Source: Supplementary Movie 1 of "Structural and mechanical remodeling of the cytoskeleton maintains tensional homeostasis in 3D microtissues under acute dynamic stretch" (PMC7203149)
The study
The authors built a device (MVAS-Force) holding an array of wells. In each well, cells in a collagen matrix form a 3D microtissue suspended around two flexible vertical PDMS cantilevers. They use it to study mechanics and the cytoskeleton during and after cyclic stretch in mouse 3T3 fibroblast, human airway smooth muscle and mouse C2C12 skeletal muscle microtissues.

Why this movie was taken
It illustrates how the device works and how force is measured. The view appears to be top-down brightfield, without fluorescent markers, with two wells one above the other. Vacuum chambers border one side of each row of wells. One cantilever per well sits on a flexible membrane moved by regulated vacuum; the other is a passive force sensor, whose deflection is tracked optically. Cantilevers are spaced 500 µm apart. Loading is normally 0.25 Hz and tracking images were taken at 15 frames per second, but this movie's own rate is not stated. The cell type (probably 3T3) and any drug treatment are also not stated. Scale bar 200 µm; no clock.

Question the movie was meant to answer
How do the two cantilevers and the microtissue between them move, if at all, when vacuum is applied?

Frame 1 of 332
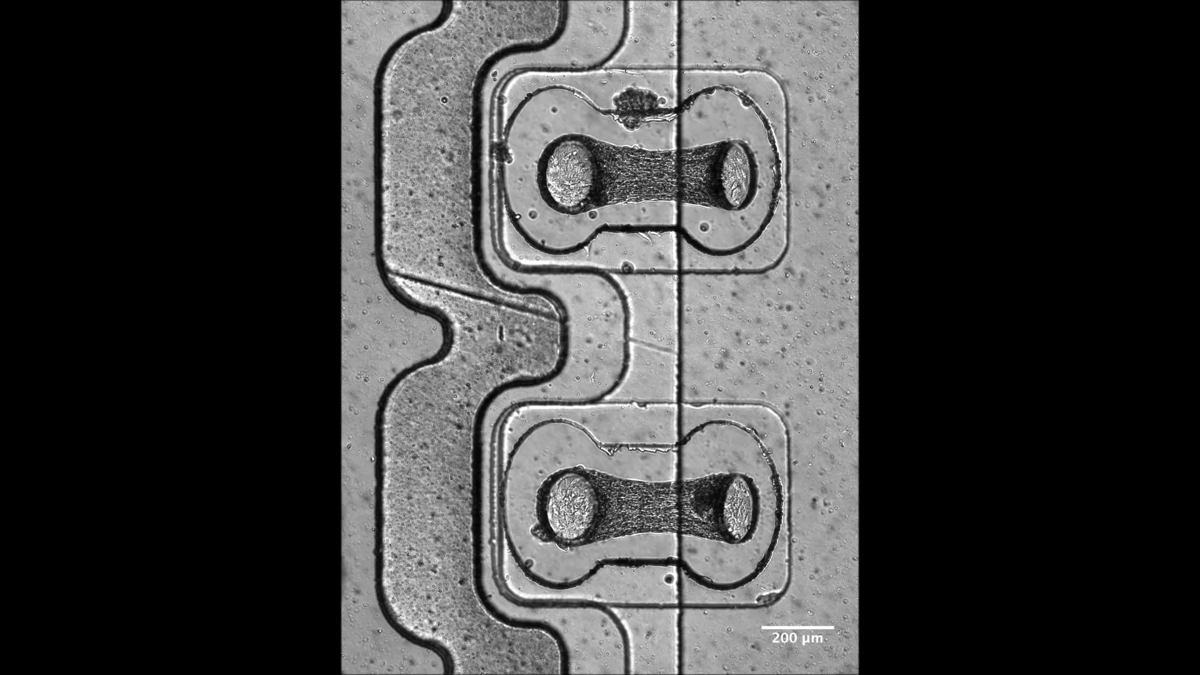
Each well holds a living microtissue, in which contractile cells (probably 3T3 fibroblasts) have remodelled a collagen gel into a band anchored around two flexible cantilevers. In such tissues, actomyosin pulls through adhesions on collagen fibres. Because the cantilevers resist, the cells and matrix align along the axis between them, and the tissue settles at a resting tension. Here both tissues are compacted, wrap both cantilevers, narrow to a smooth waist and show lengthwise texture, all signs of sustained contraction against fixed ends. The cantilever tops sit roughly 450 µm apart by the scale bar, less than the nominal 500 µm. That fits inward bending under cell-generated tension, although no unloaded reference is shown.

The cantilever nearer the vacuum chamber is presumably the driven one, since its membrane borders that chamber; the far one is the passive sensor, whose bending reports tissue force. The experiment will test whether vacuum moves the driven cantilever, lengthens the tissue, and transmits extra force through it to the sensor.

Both tissues look intact and firmly attached, and are probably at rest, though a single frame cannot rule out applied vacuum. A denser patch beside the lower tissue's sensor may be clumped cells or thicker matrix.

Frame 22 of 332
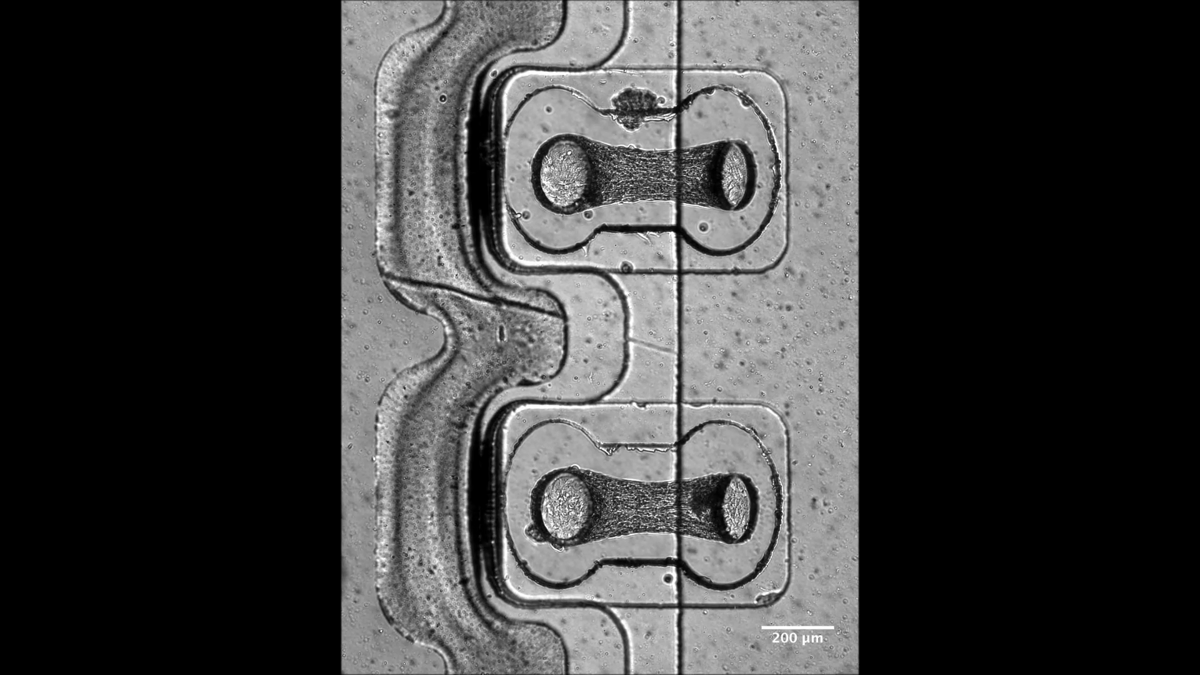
Both microtissues are now being stretched: vacuum pulls the membrane under the driven cantilever, and the tissue passes much of that movement on to the sensor. The stretch builds from the very first frames, slowly at first (about 4 µm by frame 10) and then faster as the chamber wall bows, so the opening frame is the start of loading rather than a long rest. The cantilever beside the chamber has moved about 15 µm toward it in each well, which confirms which one is driven.

The sensor tops follow in the same direction by about 8 µm, while the well floor beside them shifts only about 2 µm. Most of that is therefore real inward bending, so tissue tension is rising above the cells' resting contraction. The remaining difference, about 8 µm, is tissue lengthening of roughly 2%. The load is probably shared between stretched collagen and the actomyosin networks adhering to it.

Both tissues stay attached, without visible tearing or slippage. The matching movement in both wells suits a shared vacuum drive rather than spontaneous contraction, which would pull the two cantilevers together.

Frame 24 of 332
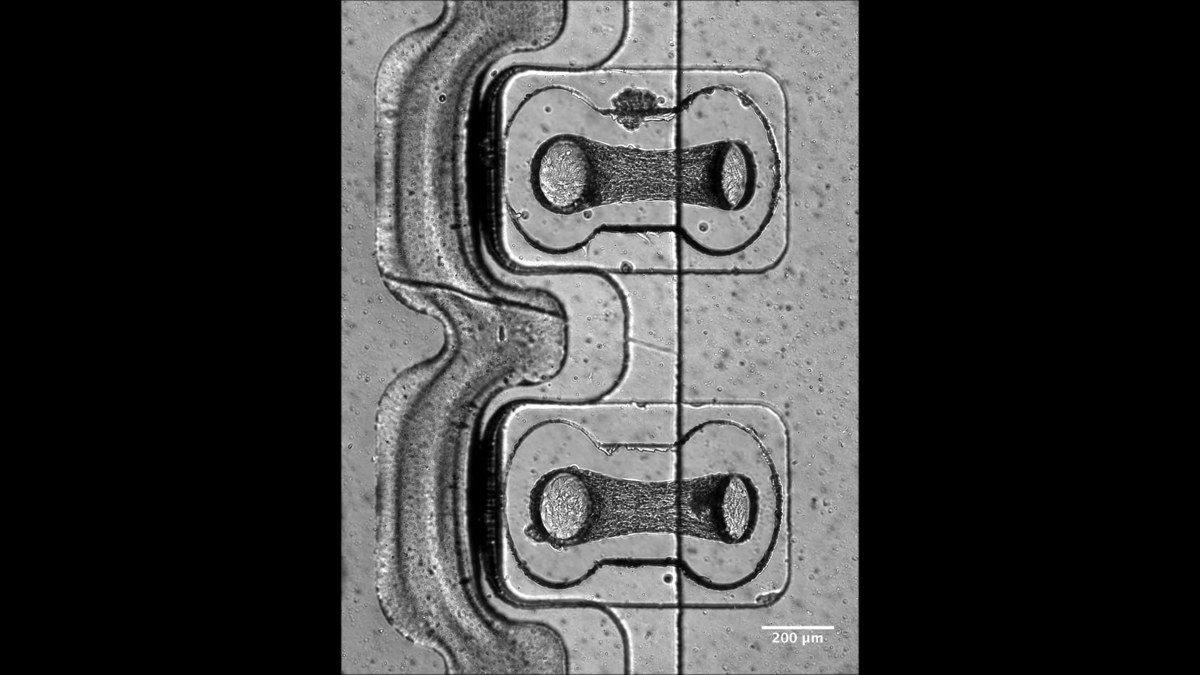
Both microtissues are still being loaded. The driven cantilever in each well moves another 2–3 µm toward its vacuum chamber, and the chamber wall bows a little further. The sensor tops follow by about 1 µm, so tension keeps rising; the tissue takes up the remaining 1.5 µm or so, well under 1% of its length. The tissue therefore does not absorb all the movement: it is stiff enough, relative to the flexible sensor, to drag the sensor along.

At this stage the load is probably shared between collagen fibres straightening along the axis and actin networks strained through their adhesions. Any cytoskeletal remodelling would not be visible here. The tissue's lengthwise texture, its waist and its grip on both cantilevers are unchanged, so the extension is being carried without visible tearing or slipping. The stretch has not slowed or reversed, so these frames belong to the loading phase.

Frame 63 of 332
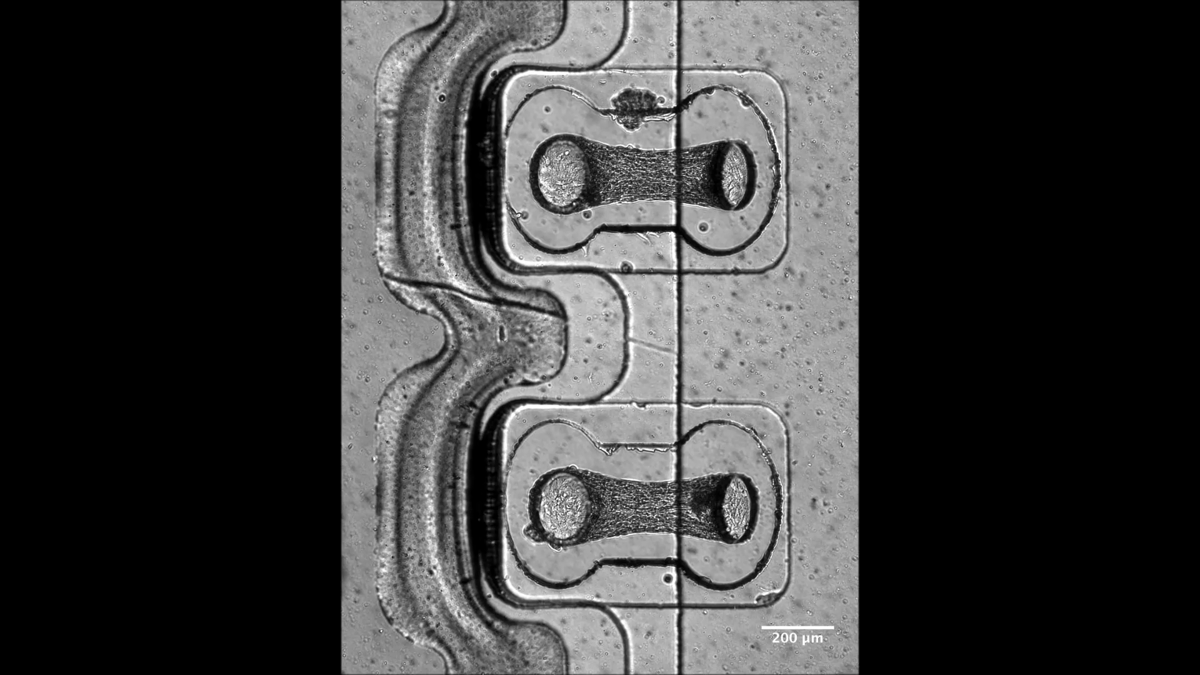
Both microtissues pass through their first peak of stretch and are now being let back, and tension falls before length does. The driven cantilevers move about 12 µm beyond the previous position, turn around between about frames 43 and 50, and begin to return; they are still about 4 µm further out now. The sensor tops reach their greatest inward bend earlier, around frames 36–45, about 12–13 µm from their starting position. They then ease back while the tissue stays near its maximum length, about 17 µm or 4% of the cantilever spacing, through frame 57.

By frame 63 the tissues are some 6 µm longer than at frame 24, yet the sensors are about 2 µm less bent. The well floor beside the sensors shows no comparable lag, so the tissue itself is losing tension near constant length. This is viscoelastic stress relaxation, as measured after step stretches in microtissues in this type of device [PMC7500532]. Rearranging actin networks, crosslinks and collagen probably dissipate the energy, but brightfield images cannot separate them. Both tissues keep their waist and attachments, so relaxation here does not reflect visible tearing.

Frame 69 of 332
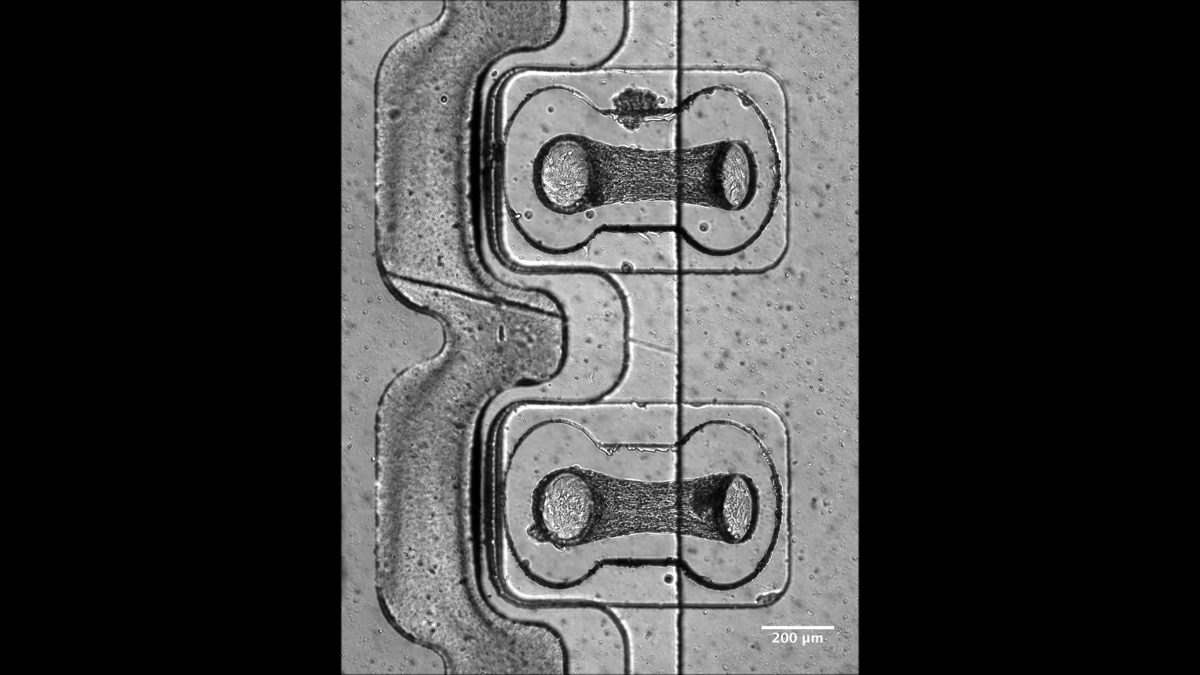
Both microtissues keep shortening as the vacuum eases, and their tension drops steeply. The driven cantilever in each well moves about 9 µm away from its chamber, half of it in one step by frame 64, while the bowed chamber wall relaxes. The sensor tops move the same way by about 4–5 µm, springing outward as the tissue pulls on them less. The rest of the movement is tissue shortening, about 5 µm or 1%.

The sensors have nearly regained their starting position although the tissues are still about 11 µm longer than at the start. At this length during loading, tension was much higher, so loading and unloading follow different force–length paths and energy is dissipated within the tissue. The bands take up the returned length without visible buckling. Elastic recoil of collagen and strained actin probably does most of this, with resting actomyosin tension keeping the band taut. Active contraction is a less likely driver, because it would pull the sensors inward as the tissue shortened.

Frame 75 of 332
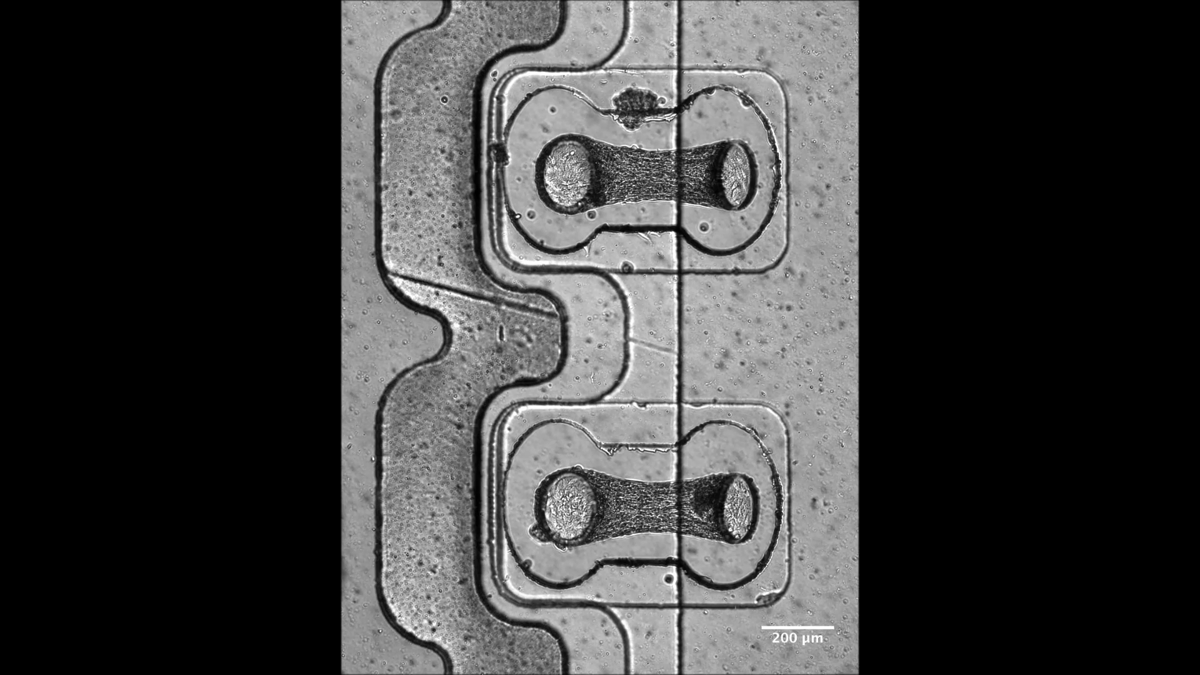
Both microtissues give back another 4 µm of stretch, about 1% of their length, and their tension falls to its starting level. The driven cantilever tops move about 6–7 µm away from the chamber: roughly 3 µm by frame 73, then a larger step by frame 75 as the chamber wall regains a sharper outline. Wall, cantilevers and well floor step together in both wells, so the drive or the movie's uneven frame timing sets this pace, not tissue viscoelasticity or cell contraction.

The sensor tops spring outward by about 2.5 µm, back to where they were in the first frame, yet the tissues are still about 6–7 µm longer than then. The same sensor bend at a greater length means that the stretch has left the tissues temporarily less tense for their length. Relaxed actin networks and rearranged collagen are the likely reasons, but the images do not tell them apart.

The bands stay straight and attached, without slack, probably kept taut by collagen recoil and the remaining actomyosin tension.

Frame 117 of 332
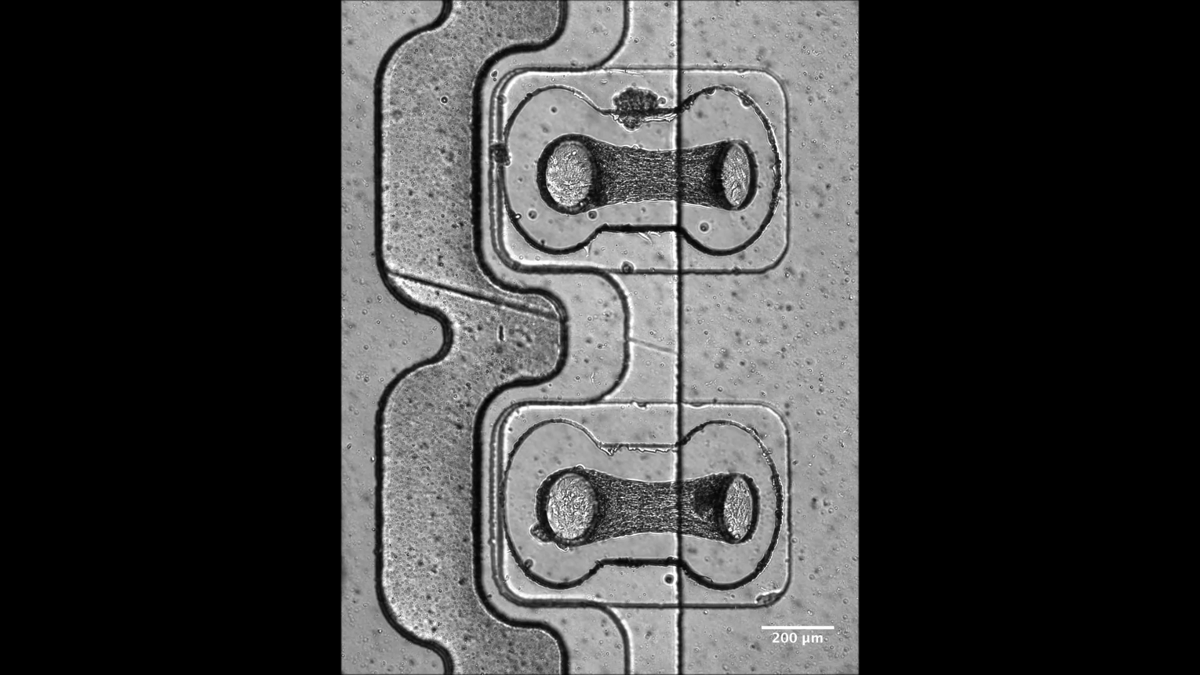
Both microtissues finish their first unloading, spend a short time near their shortest length, and begin a second stretch. The driven cantilevers return a further 9 µm or so by about frame 100, then creep back about 4 µm toward the chamber by frame 117 as the wall becomes shaded again.

The sensor tops spring outward by another 2–3 µm, reaching a limit around frames 90–100 before moving back in by a similar amount. At that limit the tissues are back at the length they had in the first frame, yet the sensors are about 2.5 µm less bent. Tension has therefore dropped below its starting level. Microtissues in this type of device are known to undershoot resting tension when returned from a stretch and then recover it slowly [PMC7500532].

From about frame 102 the sensors begin to be pulled inward by about 1 µm while the tissues are still near their shortest, which suggests that tension is already recovering. Actomyosin pull on the relaxed network is a likely source, with passive viscoelastic recovery an alternative. The bands stay straight, with no slack at the trough, and the near-return of length argues against large permanent damage.

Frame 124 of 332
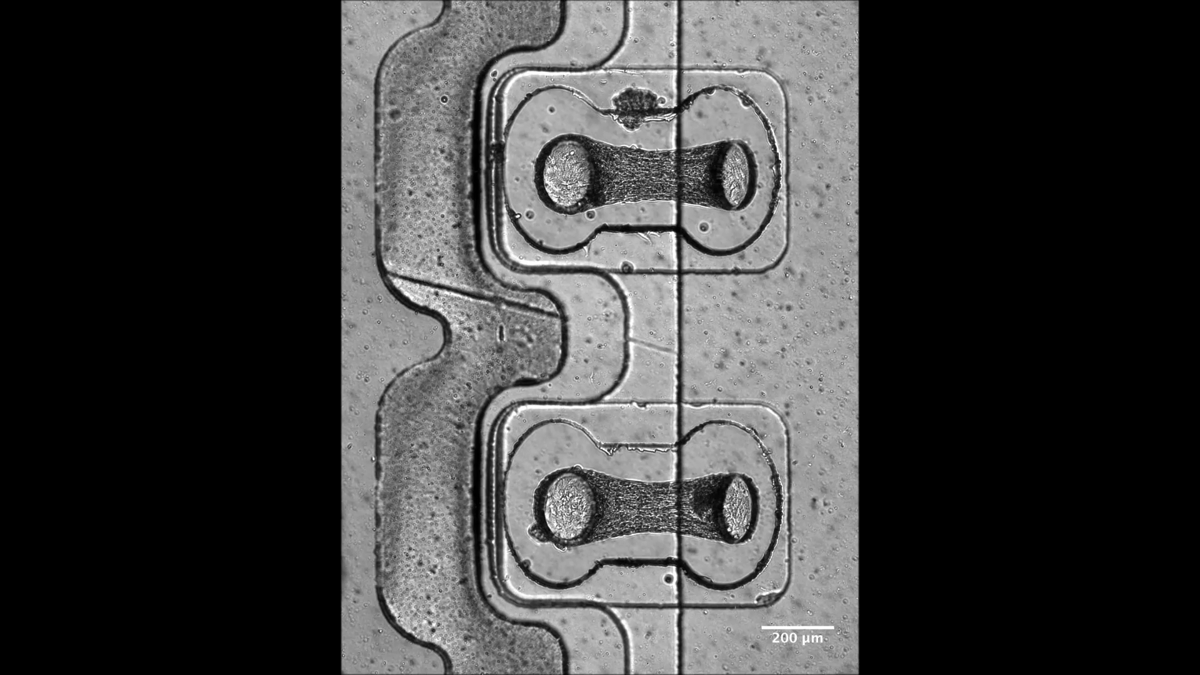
Both microtissues are in their second stretch, confirming that the device is loading them cyclically. The driven cantilever in each well moves about 6 µm toward its vacuum chamber, creeping 2 µm by frame 123 and then stepping nearly 4 µm by frame 124. Sensors, well floor and chamber wall step at the same instant, so the drive or the movie's uneven frame timing probably causes it, rather than any yielding of the tissue.

The sensor tops follow by about 3 µm, half the driven movement, leaving about 3 µm of tissue lengthening, less than 1%. Tension is therefore rising from the outset of the stretch. The driven cantilevers are back close to their position at frame 75, but the sensors now sit about 3 µm further inward and the tissues are about 2 µm shorter. At the same drive position the tissue pulls harder while being loaded than while being unloaded, as expected of a viscoelastic material.

Collagen and the attached, already tensed actomyosin network are probably taking up load again. The bands were straight at the trough and had no visible slack to remove first.

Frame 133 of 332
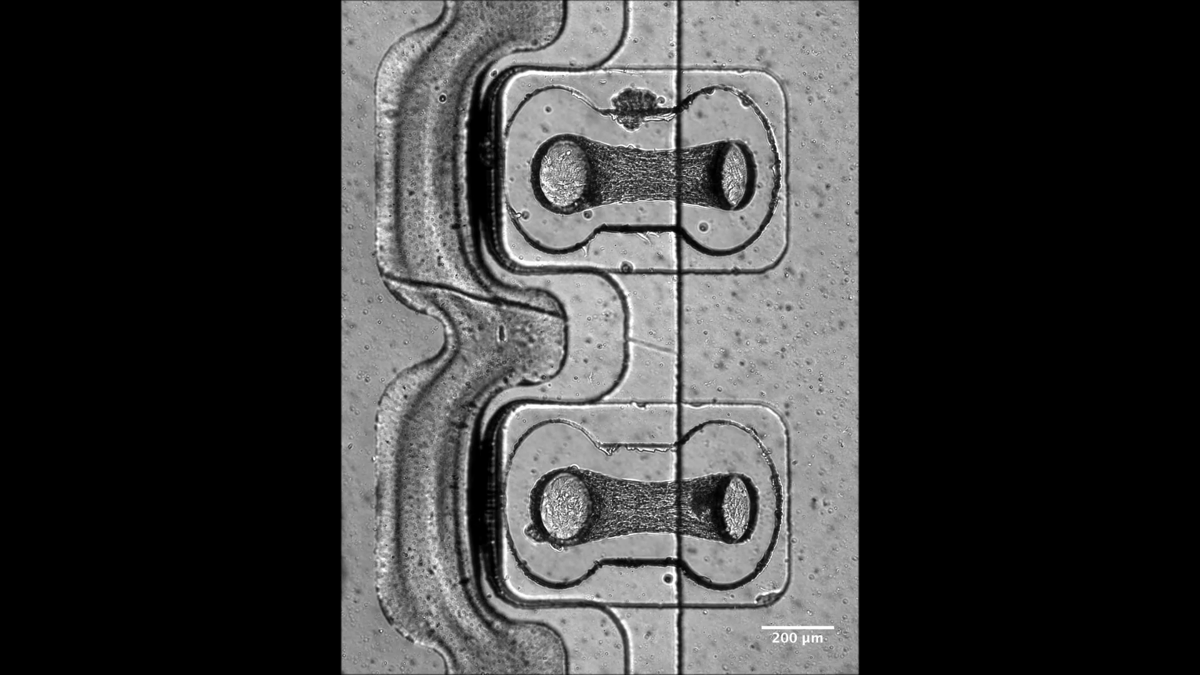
Both microtissues are well into their second stretch, and their tension climbs with it. The driven cantilever in each well moves about 10 µm nearer the vacuum chamber, nearly 3 µm of it by frame 129 and about 4 µm in a single step at frame 133. Wall, floor, cantilevers and sensors all step together in both wells, so the drive or the movie's frame timing sets this uneven pace, rather than the tissues stiffening and then yielding.

The sensor tops follow by about 5 µm, so about half the imposed movement bends the sensors and half, roughly 1% of the tissue's length, stretches the tissue. The floor beside the sensors moves only about 1 µm, so this is a real rise in tissue force. Aligned collagen and the actin networks attached to it are probably being strained again, on top of resting actomyosin tension.

The sensors sit slightly less far inward, by roughly 1 µm, than at the same tissue length in the first loading. This suggests a small loss of tension after one cycle, and it appears in both wells. Waists and attachments look unchanged.

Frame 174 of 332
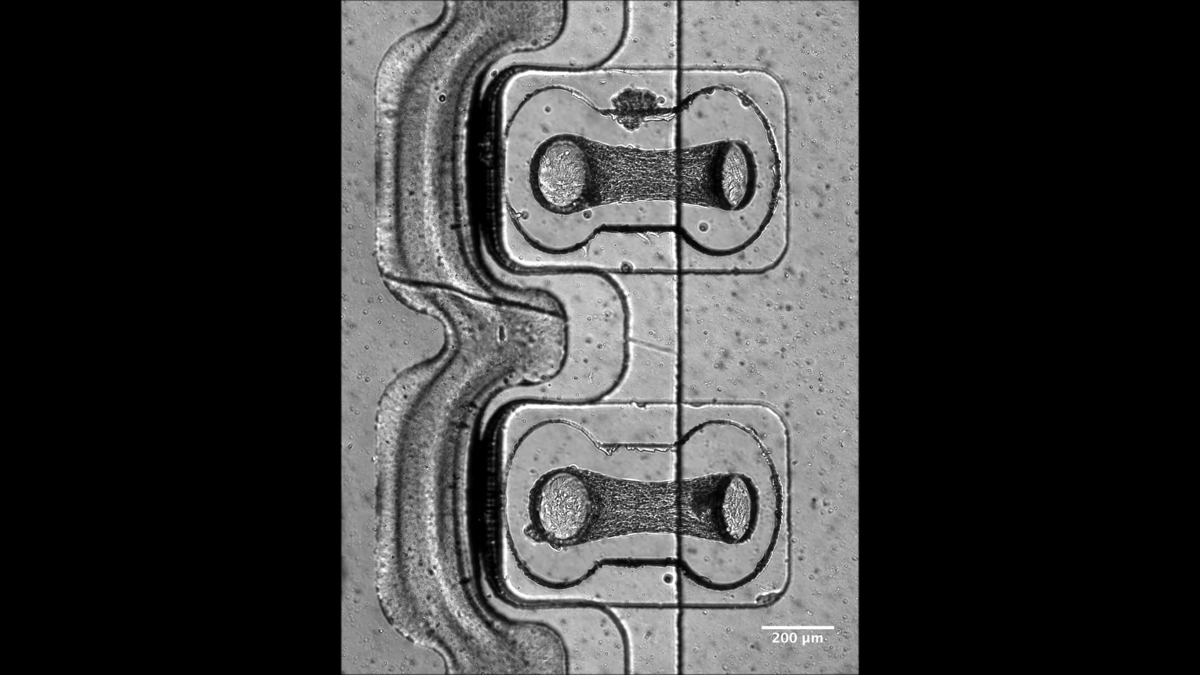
Both microtissues reach their second stretch peak and begin to shorten again, with tension once more peaking ahead of length. The driven cantilevers move another 12–13 µm toward the vacuum chamber, turn around near frames 153–160 and then return; their tops are still about 4–5 µm further out than at frame 133.

The sensor tops reach their greatest bend near frames 147–156, about 12 µm from their starting position. They then ease outward while the tissues stay at maximum length, nearly 18 µm or about 4% beyond the start, until about frame 167. By frame 174 the tissues are about 6 µm longer than at frame 133, yet the sensors are nearly 2 µm less bent. This stress relaxation repeats the first cycle, so it is a stable property of the tissue rather than damage from one stretch.

Peak length and peak sensor bend both match the first cycle to within about 2%, so peak stiffness has not changed visibly. Recoiling collagen and strained actin, with resting actomyosin tension, probably keep the bands straight as load falls. Intact waists and attachments argue against progressive tearing.

